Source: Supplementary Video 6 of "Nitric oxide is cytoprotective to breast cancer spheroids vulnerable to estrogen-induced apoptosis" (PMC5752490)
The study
The authors grow spheroids from human MCF7 breast cancer cells, either cultured without hormone or previously exposed to 17β-estradiol (E2), in hydrogel microchamber arrays, and test by live imaging how an NO-releasing compound affects them.

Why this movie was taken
It is part of an invasion assay comparing both spheroid types with and without NO donor. Two-day spheroids, here probably from E2-treated cells, were embedded in type I rat tail collagen covered by an agarose layer and cultured with, probably, 1 µM DETA/NO. Bright field, no fluorescent marker; one panel showing six spheroids. The series covers 18 h; the file has 6 frames, about 5 distinct, with no printed clock. Scale bar 0.2 mm.

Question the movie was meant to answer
Do the shape and position of the spheroids in collagen change over time under this condition, and if so, how?

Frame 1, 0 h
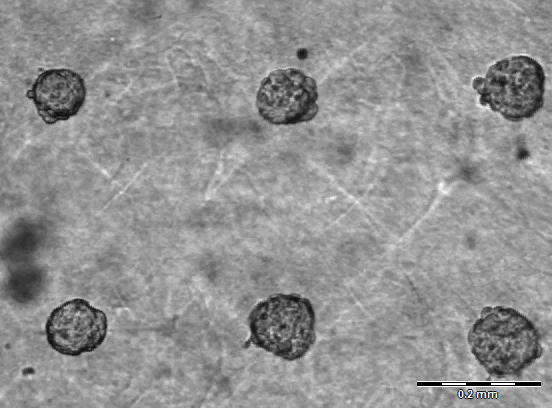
Each spheroid is a small cohesive tissue of MCF7 cells, an epithelial-type, estrogen receptor-positive breast cancer line. In other work, E-cadherin junctions tied to cortical actomyosin hold these cells together and round up the aggregate. The surrounding type I collagen is a fibrous, stroma-like matrix that cells can grip through integrins, pull on and, with proteases, cut. To invade, surface cells must gain traction on the fibres and either loosen from their neighbours or lead them out as a strand. E2 acts through the estrogen receptor to promote growth and can alter adhesion and motility. DETA/NO, if present here, releases NO slowly over many hours, and NO can modify signalling, cytoskeletal and adhesion proteins in a dose-dependent way. The experiment asks whether the cell-cell or the cell-matrix side wins.

At the start, cohesion dominates. All six spheroids are compact and nearly round, about 85-120 µm across, with sharp, dark-edged borders. A few rounded cells or blebs bulge from their surfaces, including a small knob on the spheroid in the close-up; these are probably loosely incorporated or dying cells, since none is elongated into the matrix. No invasive strands are visible, so this is the pre-invasion baseline.

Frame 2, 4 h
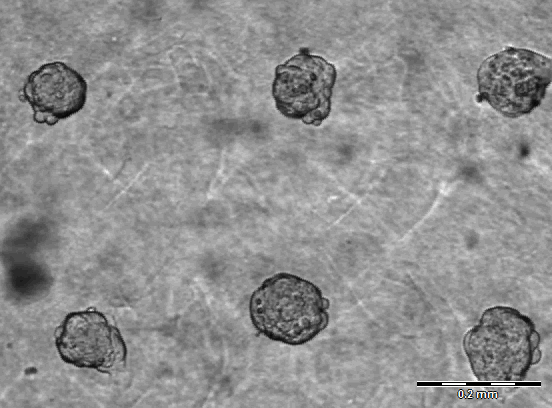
The spheroids have begun to move as whole tissues and to widen, while cell-cell cohesion still holds. Debris and the fixed lines in the gel (collagen bundles or edges of the microchambers) barely shift, yet the lower-middle spheroid has moved about 25-30 µm, and the upper-middle one a similar distance, until it touches a particle that stayed nearly in place. The lower-left spheroid has gone its own way by about as much; the other three have moved less. Differing directions rule out stage drift and argue for traction by surface cells on collagen, though local gel flow or settling cannot be excluded.

The spheroids that can be outlined already cover about a quarter to a third more area, too much for division in 4 h, so they are probably loosening or flattening. Rounded cells bulge from several borders, the lower-left one carries a thin flap on the side it is moving toward, possibly a spreading leading edge, and the upper-middle one has paler cells along one flank of its core. In other work, MCF7 spheroids laid on fibrillar collagen spread in this cohesive way (PMC11696905). No cell has left as an elongated invader, so this is collective movement, not dispersal. Without the other conditions, neither E2 nor NO can be credited.

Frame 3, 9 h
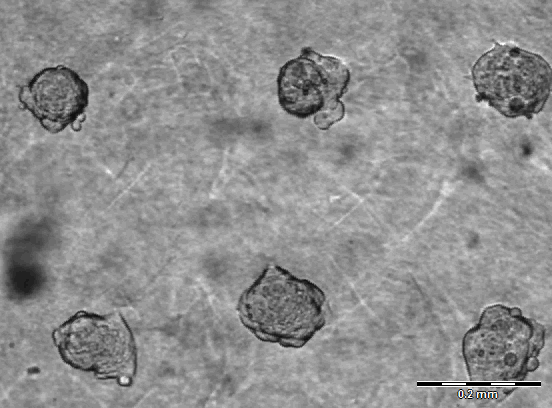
The spheroids are now moving less and changing shape more, as the balance tips from cortical tension toward adhesion and spreading on collagen. The lower-middle spheroid has gone from round to angular, with a pointed corner, and covers roughly a quarter more area, as does the lower-left one. That is too much for growth in 5 h, so their cells are probably flattening while anchored surface cells pull the border outward. The lower-middle one has shifted only about 15 µm.

The lower-left flap has widened into a fan with a thin, arched edge, which strengthens the leading-edge reading; a rounded, refractile body at one tip of the fan could be a dividing or dying cell. The upper-middle spheroid now shows a clear division of labour: a dense, round core stays compact while the paler, probably thinner group of cells spreads farther from its flank. The upper-left spheroid remains nearly round with a few surface cells, and gains little area, so the response is uneven.

Still, no elongated cell has left and the lines in the nearby gel do not realign, so this is cohesive spreading rather than established invasion. Round inclusions in the right-hand spheroids, one about 20 µm across in the lower-right one, could be vacuoles or dying cells.

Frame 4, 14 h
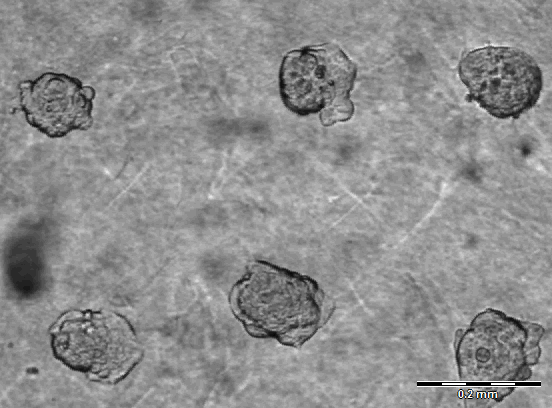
The spheroids keep shifting from rounded, tense aggregates toward spreading tissues, now nearly all of them. The upper-left one, the holdout at 9 h, has lost its smooth, dark outline, become lobed and gained about a quarter in area, probably because surface cells have loosened the cortical contour and taken hold of the collagen. In the lower-left spheroid the fan has become a broad, scalloped apron around a denser core, and the lower-middle one has thin flaps on both flanks. The upper-middle spheroid's paler cells have filled out into a continuous sheet joined to its core.

The upper-right spheroid does not widen but moves about 15-20 µm, carrying its attached debris while fixed debris nearby stays put. Its two dark inclusions are no longer at the periphery and darker patches lie nearer its centre, so its cells may be rearranging or the whole tissue rotating; focus could contribute. The lower-right spheroid holds a sharply ringed, round inclusion about 23 µm across, the size of a whole cell, possibly a vacuole, a dying cell or one cell inside another.

The advancing margins remain broad and attached, with no elongated cell or strand leaving, so cell-cell adhesion still holds.

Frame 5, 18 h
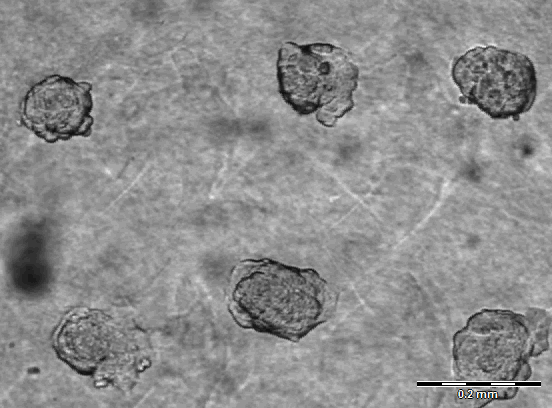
The spheroids are separating further into a compact core and a thin spreading margin. In the lower-left one the apron has pushed about 10 µm farther and lost its smooth edge, becoming ragged and faint with small refractile clumps at its rim, while the core stays rounded. Its outer cells are probably flattening and loosening from each other; blebbing or death at the margin could look similar. The lower-middle spheroid keeps a dense oval core inside thin flaps, and the lower-right one's side flap has become paler, flatter and wider, while its ringed inclusion is no longer visible, so that body has dispersed, moved or left the focal plane.

The upper-left spheroid has regained a rounder, darker-edged core with small bulging cells around it, yet it has not shrunk: cortical tension may be smoothing its contour, but its spreading has not been undone. The upper-right one has moved another 10-15 µm with its debris, past fixed debris nearby.

Over 18 h, then, the spheroids shift by tens of micrometres, most lose their round shape, and the five that can be outlined cover about 1.4 to 2.4 times their starting area, without a clearly detached, elongated invader. Without the comparison conditions, neither E2 nor NO can be credited.

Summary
MCF7 spheroids behave as small tissues: cell-cell adhesion and cortical tension keep them round, while adhesion to collagen lets surface cells spread and pull. At 0 h cohesion dominates, and all six are compact. By 4 h three have moved as wholes by about 25-30 µm in different directions, while fixed lines and debris shift only a few micrometres, and the spheroids already cover a quarter to a third more area. Traction on collagen probably drives this, although local gel flow remains possible.

By 9 h spreading becomes the larger change: the lower-middle spheroid is angular and wider, the lower-left one has a fan-like edge, and the upper-middle one separates into a dense core and paler cells. By 14 h these margins have become aprons and flaps. By 18 h the lower-left apron is ragged, while the upper-left spheroid regains a rounder contour without shrinking. The five spheroids that can be outlined end at about 1.4 to 2.4 times their starting area, probably more by flattening than by division. In other work, MCF7 spheroids on fibrillar collagen spread three- to fourfold in 24 h with a compact centre (PMC11696905). Spreading here is uneven, and no elongated cell or strand clearly leaves. Adhesion, tension and traction are inferred, since none was measured.

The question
Yes, both change. Centres shift by roughly 25-50 µm over 18 h in differing directions, partly through one-sided spreading and most strikingly between 0 and 4 h; the upper-right spheroid also moves between 9 and 18 h, carrying its debris. Most spheroids become lobed, angular or flanged (9-18 h), clearest in the lower-left, lower-middle and upper-middle ones. The upper-left one ends wider but nearly round, and the upper-right one stays compact, widening mainly before 9 h.

The movie clearly answers the descriptive question for these spheroids, but only partly the biological one. It shows collective movement and spreading without established single-cell invasion. Spheroids in the study's companion collagen films also change shape and spread, in one film flattening and merging, but those films carry no condition labels either. With an uncertain condition, this movie cannot show whether E2 or NO promotes or restrains spreading.

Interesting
1. Spreading is one-sided in the lower-left and upper-middle spheroids (9-18 h). Cell differences or local collagen could break symmetry; thin, flat margins might also mean spreading along a gel interface rather than into the matrix. The asymmetry is clear, its cause is not. Confocal stacks with collagen reflection and E-cadherin and actin labels would test this.

2. Round inclusions appear in the right-hand and upper-middle spheroids, including a cell-sized one in the lower-right at 9 h and a ringed one at 14 h, gone from view at 18 h. They could be vacuoles, dying cells or entosis (one cell entering another), which MCF7 cells undergo when deprived of matrix (PMC12524069). Confidence is low. Membrane, nuclear and caspase labels would separate these, and ROCK inhibition should reduce entosis.

3. The lower-left apron becomes ragged and refractile at 18 h, after a single refractile body appeared at its tip at 9 h. Its cells may be loosening before dispersal, or blebbing and dying. I am moderately sure of the change, unsure of its meaning. Longer imaging with a viability dye and E-cadherin reporter, with and without NO donor, would distinguish them.

